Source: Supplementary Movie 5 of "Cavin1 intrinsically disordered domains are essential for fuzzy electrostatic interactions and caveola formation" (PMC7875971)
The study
Caveolae are small pits in the plasma membrane built from caveolin and cavin proteins. Cavin1 has three disordered, negatively charged regions (DR1, DR2, DR3) between helical regions. The authors remove or change these regions and test what this does to Cavin1 in the test tube and in cells.

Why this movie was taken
It shows Cavin1 lacking the first disordered region (Cavin1-ΔDR1); a companion movie shows full-length Cavin1. The cells are live human prostate cancer PC3 cells, which make caveolin-1 but no cavins of their own. Green is GFP-Cavin1-ΔDR1; red is Rab5a-mCherry, a marker of early endosomes. Both are introduced by transfection; the text says imaging was at an early point, 12 h after transfection. Single panel, fluorescence microscopy, one frame every 4 s, 500 frames (about 33 min). The number at top left is the frame number, not a time. Scale bar 5 µm.

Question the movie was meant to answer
How do the truncated Cavin1 structures behave over time, and how do they relate to Rab5a-labelled endosomes?

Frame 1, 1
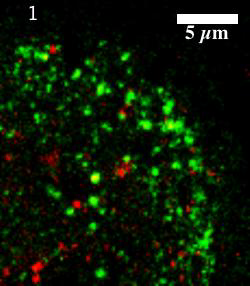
Caveolae form when Cavin1 trimers assemble into a coat on membrane rich in caveolin-1, helped by binding to acidic lipids such as PI(4,5)P2. PC3 cells make caveolin-1 but no cavins, so their caveolin lacks this coat, and earlier work shows that adding full-length Cavin1 restores caveolae. The coat normally holds caveolae fairly stable at the surface, while Rab5a marks early endosomes, which receive and sort internalised membrane. The test is whether Cavin1 without DR1, a flexible acidic stretch, still makes a surface-held coat or ends up on structures that move and meet endosomes.

At the start, the truncated protein still assembles: GFP-Cavin1-ΔDR1 is concentrated in puncta over a weak background. Many crowd along the curved cell margin, some merging into patches, as expected for plasma membrane assemblies. Others, rounder and well separated, lie further in; these could be internal carriers or clusters on the membrane above or below. Rab5a endosomes are fewer and mostly distinct. Several touch Cavin1 puncta, and one bright inner punctum carries both markers, so some ΔDR1 may already be on endosomes. Optical overlap could also explain this, so shared movement will be the better test. Caveolin-1 is unlabelled, so whether any punctum is a true caveola remains open.

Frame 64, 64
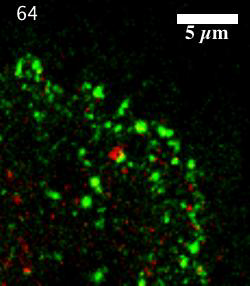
The border of the Cavin1-ΔDR1-rich zone is drawing back, and the assemblies along it move in with it. Over about 4 min the upper border withdraws by under 1 µm at its far left but by nearly 3 µm in the middle, and its many small puncta give way to fewer, larger ones, probably through crowding or clustering as membrane is pulled in, though some may simply have left focus. Very faint GFP persists beyond this border, so the true cell edge may lie further out and need not have retracted as far. Several rounder inner puncta barely shift, so they are long-lived and not carried along by the border.

A Rab5a endosome appears to travel about 3 µm inward from near the margin and reaches a Cavin1-ΔDR1 punctum after roughly 2 min. The two then stay side by side for another 2 min and partly overlap by the end. Such lasting contact suggests docking or tethering more than a chance crossing, but fusion is not shown. The inner punctum I called double-labelled keeps a central Rab5a-channel signal throughout, weakening by about a quarter. Rab5a may really be there, but its GFP is so bright that bleed-through is possible.

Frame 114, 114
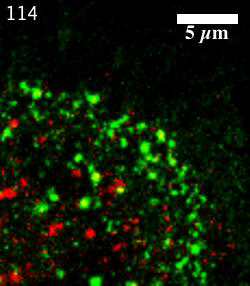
A large Cavin1-ΔDR1 assembly leaves the withdrawing border and moves about 1.5 µm inward in roughly a minute, then nearly stops, while its close rim neighbour barely moves. Bulk retraction alone would not readily separate them, so this one probably slid along the membrane or was internalised; these images cannot distinguish the two. The upper-left margin keeps withdrawing while the right side holds, and the settled inner puncta persist.

Contacts with Rab5a endosomes look mostly temporary. In the earlier pair the endosome moves off inward by about a micrometre within some 16 s and the Cavin1 punctum stays where it was, so docking was too strong a reading. Another endosome sits between two long-lived puncta, then appears to move off, leaving both intact. In contrast, a small punctum stays near a Rab5a structure for about 100 s, both shift slightly toward the margin, and they overlap at the end. That suggests tethering, but not fusion.

The deeper of the two settled inner puncta gains Rab5a-channel signal, by roughly 60%, without moving. Rab5a may be gathering on it, although GFP bleed-through could contribute. More bright endosomes appear deeper in the cell, through arrival or a focus change.

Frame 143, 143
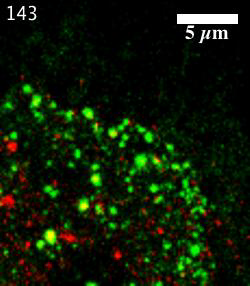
Cavin1-ΔDR1 structures are now moving inward and meeting Rab5a endosomes deeper in the cell. A large punctum travels about 2.5 µm inward over 2 min, with a jump of about 1 µm in roughly 20 s, and comes up against an endosome that shifts much less. It brightens at that step, through merging of puncta or a better focal position, and a smaller Cavin1 punctum draws in beside it. The contact lasts about a minute, and the endosome lengthens slightly at the end. Overlapping signal makes mixing possible, but two distinct bodies remain, so this is probably docking.

The pair I called tethered separates to about 1 µm within 20 s, so that reading was too strong. Its Cavin1 punctum still drifts nearly 2 µm inward, with the endosome nearby until its Rab5a signal becomes weak and diffuse. Shared flow could explain this as well as a link.

The upper rim withdraws about another micrometre, while the long-lived inner puncta stay put, so movement is selective rather than whole-cell drift.

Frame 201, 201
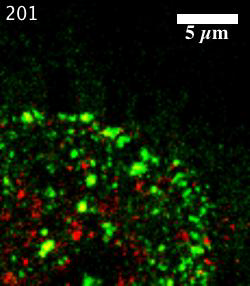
The Cavin1-ΔDR1 assembly that had come up against an endosome separates from it without being absorbed, so my docking reading was too strong for more than a brief contact. Their centres move from about 1.4 to 2 µm apart within roughly 75 s and then stay well apart: the Cavin1 body drifts slightly further in while the endosome shifts the other way. Both persist, which argues against fusion. Small Cavin1 puncta remain beside the larger one, so Cavin1 structures keep company with each other longer than with this endosome.

The upper-left margin draws in about another 2 µm while the right side holds, and separate rim puncta gather into elongated patches. Shrinking membrane area probably crowds them; coat merging cannot be resolved.

The two settled inner puncta stay almost still, and both keep central Rab5a-channel signal throughout. In the deeper one it is now about three times its level at the start, whereas GFP around the saturated core has grown by only about a fifth. Its neighbour, with similar GFP, has not risen much. Bleed-through alone therefore fits poorly, and stable Rab5a recruitment becomes more likely, though the saturated GFP core leaves room for doubt.

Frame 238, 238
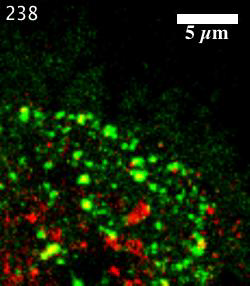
The early endosomes are now enlarging, while the Cavin1-ΔDR1 assemblies keep their identity beside them. A Rab5a ring about 1.4 µm wide, probably the limiting membrane of a swollen endosome, comes into view near the large inner Cavin1 body. A smaller endosome comes alongside, and within about 24 s one elongated Rab5a body, roughly 2.5 µm long, covers both positions. Homotypic fusion, which Rab5 drives and extra Rab5a exaggerates in other cells, is likely, though stacking in depth could look similar.

Further in, two small Cavin1 puncta repeatedly part and close up, then stay against Rab5a membrane for about 50 s. They overlap it only where they touch, so this suggests contact or local coat transfer rather than uptake.

The upper rim has stopped withdrawing. Faint GFP signal now stands out several micrometres beyond it, supporting the view that this rim is the border of the puncta-rich region, with thin lamella or a neighbouring cell outside.

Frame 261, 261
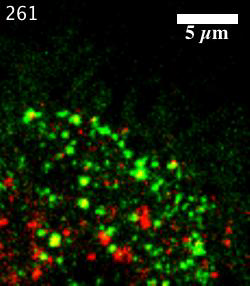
The early endosomes keep remodelling, and Cavin1-ΔDR1 bodies lie against them without spreading over them. The elongated Rab5a body briefly looks two-lobed, then swings upright and becomes more compact. It stays one body for about 90 s, as expected after homotypic fusion, though tightly clustered endosomes could still look like this. A Cavin1 punctum appears on its flank midway through and stays for about 50 s, partly overlapping and then lying beside it. This suggests a contact outlasting chance collision, but the endosome hardly travels, so shared movement cannot test attachment.

Deeper in, the elongated Cavin1 body resolves into a large body that rounds up and a smaller one that settles about 1.5 µm away among Rab5a structures. This could be fission or two touching bodies separating; either way, some Cavin1 associations are reversible. Nearby, small puncta continue to make and break endosome contacts.

The two long-lived inner puncta remain nearly still, and the rim stays in place, so these local rearrangements do not reflect continued retraction.

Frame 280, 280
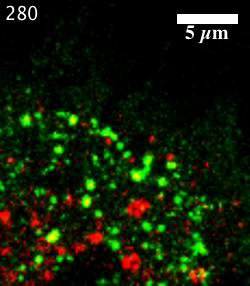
The early endosomes are probably swelling into vacuole-like compartments. The narrow Rab5a body broadens within about 25 s and then rounds into a dim-centred structure roughly 2 µm wide; a small side lobe loses its outline late on. Continued homotypic fusion would explain this, helped by the extra Rab5a, but rotation or a focus change could contribute.

This endosome also shows how easily its overlap with Cavin1-ΔDR1 is undone. It first shifts about a micrometre with its flanking Cavin1 punctum beside it and covers a second punctum for about 20 s. It then moves more than 1.5 µm back toward the rim within about 16 s, leaving both puncta behind. The second punctum never moves and loses its Rab5a signal at once, so its double label was only the endosome lying over it.

Deeper in, two Rab5a endosomes move from about 2 to 3.5 µm apart. Cavin1 puncta line up as a strand between them, then gather into two separate bodies, suggesting mobile, reversible clustering rather than a lasting bridge.

Farther along the right side, a ring-like Rab5a endosome appears among Cavin1 puncta, carrying GFP patches for at least 25 s. This is the better candidate for ΔDR1 on endosomal membrane, although puncta stacked above or below could look the same.

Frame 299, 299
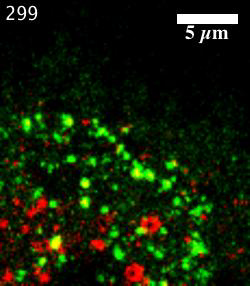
A Cavin1-ΔDR1 punctum now stays in contact with a moving early endosome, the best sign of attachment so far. It touches the swollen Rab5a body's inner side early, gaps slightly, then keeps contact for the last 40 s as the endosome moves about 1 µm deeper. The punctum swings to its flank, yet their centres stay about 1 µm apart, as if it slides along the membrane or turns with it. Shared flow still cannot be excluded, and its signal remains local.

This endosome and another deeper one now appear as clear rings with dark lumens, supporting swelling over a change of view.

The ring-like endosome carrying GFP patches persists for over a minute, then disappears within about 12 s. Cavin1 puncta remain around that site, which weakens it as a case of incorporation, though loss of focus is possible.

Nearer the rim, an L-shaped Cavin1 assembly compacts into two adjoining bodies, so clustering continues without clear coalescence.

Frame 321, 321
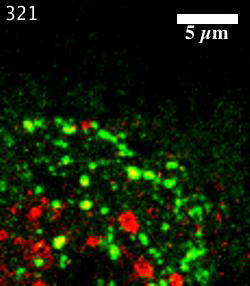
The best candidate for attachment now comes apart, so my reading of a Cavin1-ΔDR1 punctum carried by an endosome was too strong. The swollen Rab5a body moves nearly 2 µm sideways, mostly in the first 70 s, while the punctum stays almost where it was. Its position therefore shifts from one flank, along the underside, to the trailing side, and by the end the two are clearly apart. The contact lasted over a minute but did not hold them together; a weak, slipping tether or simple proximity would fit. The endosome keeps its size and a dark lumen, with no lasting GFP on its rim.

Deeper in, small Cavin1 puncta line up between a large Cavin1 body and a neighbouring endosome, touching it for about 45 s while Rab5a stays confined to the endosome. Reversible clustering or brief tethering could produce this.

Nearer the rim, the two adjoining Cavin1 bodies remain distinct and part slightly, arguing against coalescence. The upper rim almost holds, although the faint GFP fringe beyond it, probably thin lamella, begins to draw back. The fringe and the puncta border can therefore move separately.

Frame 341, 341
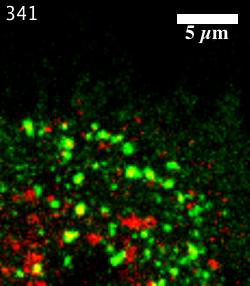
The early endosomes keep changing shape and meeting one another, while their contacts with Cavin1-ΔDR1 stay brief. The swollen Rab5a body loses its clear lumen, becomes more compact, then stretches. A small ring-like endosome stays within about 2–3 µm of it nearly throughout: it touches it about half-way through, draws off, touches again for a few seconds, parts, and comes up once more at the very end, giving a joined profile just over 3 µm long. Such repeated touching suggests reversible tethering or confinement more than a step already committed to fusion; the small ring is still distinct. A Cavin1 punctum touches the large body early and is clear of it within about 12 s; another overlaps a smaller endosome late and separates as quickly.

A better candidate for lasting association lies deeper: a Cavin1 punctum stays within a Rab5a cluster throughout, and their signals overlap strongly near the end. Crowding or bleed-through could still explain this.

At the rim, one Cavin1 assembly moves about 1 µm inward to meet another, and a strand compacts into a round body. The long-lived puncta barely shift, so this clustering is local.

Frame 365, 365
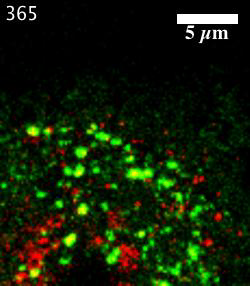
The swollen early endosome loses much of its Rab5a signal, without fusing with the neighbour it had met. The two stay joined for about 30 s and then separate again, with the smaller one still ring-like, so this contact too was reversible. The larger body then shifts about 1.5 µm, briefly touches a Cavin1-ΔDR1 punctum, and fades to a diffuse patch while the punctum stays put. Rab5a release during maturation could explain this, as could movement out of focus; bleaching alone is unlikely because nearby endosomes stay bright.

Deeper in, a large Cavin1 body remains beside a ring-like Rab5a cluster for most of the 96 s. Another punctum stays within the enlarging endosome cluster, so some associations last, though crowding could maintain both.

Nearer the rim, a Cavin1 strand appears to divide: its inner part moves about 1.3 µm to join a long-lived punctum, while the rest rounds up. Another pair draws together but remains two-lobed, consistent with clustering rather than coalescence.

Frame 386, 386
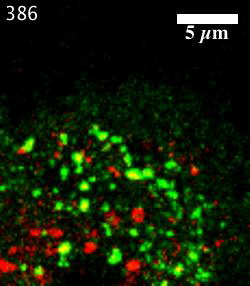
The early endosomes become more compact and several regain clear outlines, while Cavin1-ΔDR1 assemblies still meet and leave them. The endosome that had faded to a diffuse patch brightens again within about a minute, so a focus change now explains that loss better than Rab5a release. As it brightens, its signal briefly surrounds a Cavin1 punctum, which soon lies at its edge again and hardly moves, so uptake is unlikely.

Deeper in, the Rab5a cluster beside the large Cavin1 body condenses to about 1.2 µm wide and a gap opens between them; that long association was therefore reversible too. A second endosome approaches the same body, then withdraws by more than a micrometre.

Nearer the rim, a Cavin1 body separates into two, one part moving about 1.2 µm inward; this supports clustering without coalescence. At the left rim, another assembly moves inward and elongates, with Rab5a against its inner end for the last 30 s or so, a contact not yet tested by shared movement.

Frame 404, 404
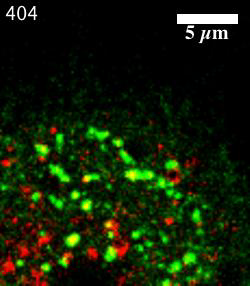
The Cavin1-ΔDR1 assemblies keep meeting early endosomes repeatedly, with no sign of full incorporation. The endosome that had opened a gap beside the large deep Cavin1 body is back against it within about 12 s and stays for the remaining minute, turning ring-like and then stretching along its side. Separation was therefore only a pause, which fits weak, re-forming contact or confinement in a crowded region.

Nearby, a Cavin1 punctum moves from the edge of a Rab5a cluster to its middle and overlaps it for the last 25 s or so. Endosomal recruitment is possible, but so is stacking in depth.

Nearer the rim, two Cavin1 bodies converge within about 40 s, then stretch into a lobed strand, again without clear coalescence. Rab5a touches this strand's tip and a neighbouring strand's tip at different moments, each only briefly. At the left rim, the Rab5a contact breaks within about 12 s, so it was not attachment; the Cavin1 assembly drifts on by about a micrometre.

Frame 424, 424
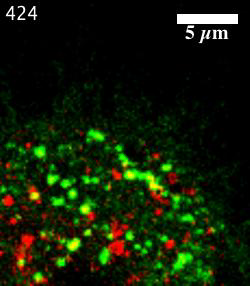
The Cavin1-ΔDR1 assemblies keep parting and rejoining without coalescing, and their overlaps with early endosomes again prove reversible. The lobed strand formed near the rim splits into two bodies within about 30 s, rejoins, then parts again to about 1.2 µm. Two coat-bearing units held by weak clustering or confinement explain this better than a continuous coat.

The deep Cavin1 punctum I took as possibly recruited to a Rab5a cluster now lies at its edge, while the cluster's centre loses its GFP overlap by about 50 s, so stacking or surface contact fits better. The large Cavin1 body nearby also separates from its endosome and is touching Rab5a membrane again at the end.

Farther out on the left, a ring-like endosome probably moves about 1.5 µm inward in the last 12 s onto a nearly stationary Cavin1 punctum: here the endosome makes the approach. Rab5a also stretches along the inner end of the right-hand strand late on. Both contacts are too new to indicate attachment or transfer.

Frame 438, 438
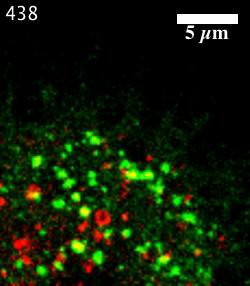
The early endosomes do the travelling here, while the Cavin1-ΔDR1 assemblies they touch stay put. The Rab5a body at the inner end of the right-hand rim strand rounds into a ring beside it, then leaves. It appears to move about 4.5 µm inward within roughly 25 s, with just over 2 µm covered in one 8-s stretch, before slowing near a long-lived Cavin1 punctum without touching it. Such speed suggests motor-driven transport, probably dynein on microtubules; the ring stretches and almost fades on the way, so its identity is likely rather than certain. It carries no obvious GFP away, so this contact did not transfer a visible Cavin1 coat.

On the left, the new contact breaks within about 8 s. A Rab5a ring, possibly the same endosome, then approaches from nearly 2 µm away and overlaps the Cavin1 punctum at the end. The punctum shifts very little, so repeated encounter fits better than tethering.

Deeper in, the large endosome beside the large Cavin1 body is gone from that side by about 36 s, through movement or focus change, and the Cavin1 body remains.

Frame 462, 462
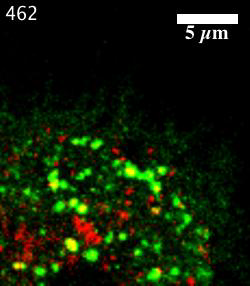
The early endosomes keep moving and meeting one another, while the Cavin1-ΔDR1 assemblies mostly stay and cluster. The ring that had travelled in from the rim shifts about 1.5 µm within 16 s to lie against a long-lived Cavin1 punctum, then draws away by about 48 s, leaving it nearly in place. The endosome then forms a two-lobed Rab5a profile, nearly 3 µm long, with another Rab5a body for the last 48 s. This suggests endosome docking, perhaps early homotypic fusion; its lobes are still distinguishable. A small Cavin1 punctum touches its flank but is clear of it at the end.

A second Rab5a body probably leaves the same rim strand and moves inward without visible GFP, repeating departure without coat transfer. The left-hand contact breaks up within about a minute.

Cavin1 assemblies also gather: one jumps over a micrometre within about 16 s and joins a pair, two long-lived puncta close from about 1.4 to 0.8 µm, and rim bodies link into a branched chain. Their lobes persist, again favouring clustering over coalescence.

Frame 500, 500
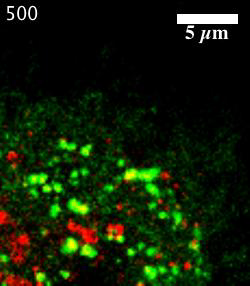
The Cavin1-ΔDR1 assemblies show again that they are clusters of separable units, and an early endosome now moves with one of them. Over about 2.5 min the compact group on the left opens into four or five puncta, as a loose cluster would. The rim chain straightens, its lower arm splits off, and its remaining lobes pack into a bar; coalescence there is unresolved.

Deeper in, a Rab5a ring comes up to a Cavin1 punctum and keeps contact for the last 75 s or so. After a quick first step the ring drifts nearly another micrometre, and the punctum follows by about 0.6 µm with their centres staying 0.6–0.9 µm apart, while neighbouring puncta shift 0.3 µm or less. This is real shared movement, so tethering or attachment is likely, though local flow is not excluded. The drift brings the ring against a second, stationary punctum, and GFP finally overlaps rim and lumen; stacking in depth is likelier than uptake. The two-lobed endosome looks like separate bodies within 24 s, weakening early fusion; its parts then rejoin and one briefly touches the long-lived pair.

Over 33 min, ΔDR1 forms persistent but mobile clusters that meet endosomes repeatedly, without proven incorporation. Whether losing DR1 causes this needs the full-length comparison.

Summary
In PC3 cells, which have caveolin-1 but no cavins of their own, added Cavin1 can assemble on caveolin-rich membrane. Cavin1-ΔDR1 still assembles. At the start it formed many small puncta, crowded along the border of a puncta-rich zone, plus rounder ones further in. By about 13 min (frame 201) the upper-left border had withdrawn roughly 5 µm, and its assemblies had become fewer and larger. It then paused, but from about 19 min (frame 280) it crept in again, by about 3 µm at the far left by 28 min (frame 424). The faint GFP fringe outside it drew back separately, mostly in frames 295–350.

Some assemblies moved 1–3 µm inward; others barely shifted for many minutes. From about 15 min, Rab5a endosomes enlarged, and several had dark lumens by 20–21 min (frames 299–321). Overexpressed Rab5a probably contributed. Endosomes repeatedly touched Cavin1 bodies for seconds to minutes, then usually parted. Near 29 min (frames 424–438) one apparently travelled about 4.5 µm inward without visible GFP. Cavin1 bodies kept gathering into strands and separating, so by 33 min (frame 500) clusters persisted but had been rearranged.

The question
The movie answers this partly. It is clearest on behaviour: ΔDR1 assemblies persist, some move inward, and they cluster and separate (frames 1–201, 386–424, 462–500). Their relation to Rab5a endosomes is repeated close contact, usually reversible. One overlap vanished as soon as the endosome moved off a stationary punctum (261–267). One long contact slipped and parted (280–321).

Two cases suggest more. A punctum moved about 0.6 µm with a Rab5a ring in the last minute (485–500). A long-lived inner punctum gained about threefold Rab5a-channel signal by frame 143 and kept it, with much less change in its GFP flank. A punctum inside a Rab5a cluster (321–365) remains unresolved.

Lasting incorporation into endosomes is therefore possible for a few bodies but not shown: stacking in depth, focus changes, saturated GFP and bleed-through limit every overlap. Caveolin-1 is unlabelled, so the structures cannot be called caveolae. In the companion movie, full-length Cavin1 forms mostly smaller puncta with few bodies this large. With one cell each and different display settings, that only suggests an effect of losing DR1.

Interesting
First, Cavin1 bodies join into strands but often split again (frames 386–424, 462–500). They may be discrete coat units held by weak adhesion or confinement. I am fairly confident of the separations, less so of the cause. Super-resolution imaging with caveolin-1 labelled, plus photobleaching of one lobe, would test whether lobes exchange protein.

Second, small rim puncta gave way to larger bodies as the puncta-rich border withdrew (frames 1–201). Shrinking or slackening membrane might crowd coats, or an actin boundary might sweep them inward. Full-length Cavin1 also gathers at a retracting tip in the companion movie, so such crowding may not need the loss of DR1. The withdrawal is clear; the mechanism is a guess. A membrane dye, an actin marker and controlled stretch or myosin inhibition would help.

Third, one inner punctum gained Rab5a-channel signal without moving (frames 64–143) while a neighbour with similar GFP did not. It may be a Cavin1-rich compartment recruiting Rab5a. Confidence is moderate to low, because its GFP core is saturated. Single-label controls, unsaturated imaging and a second endosome marker would settle it.

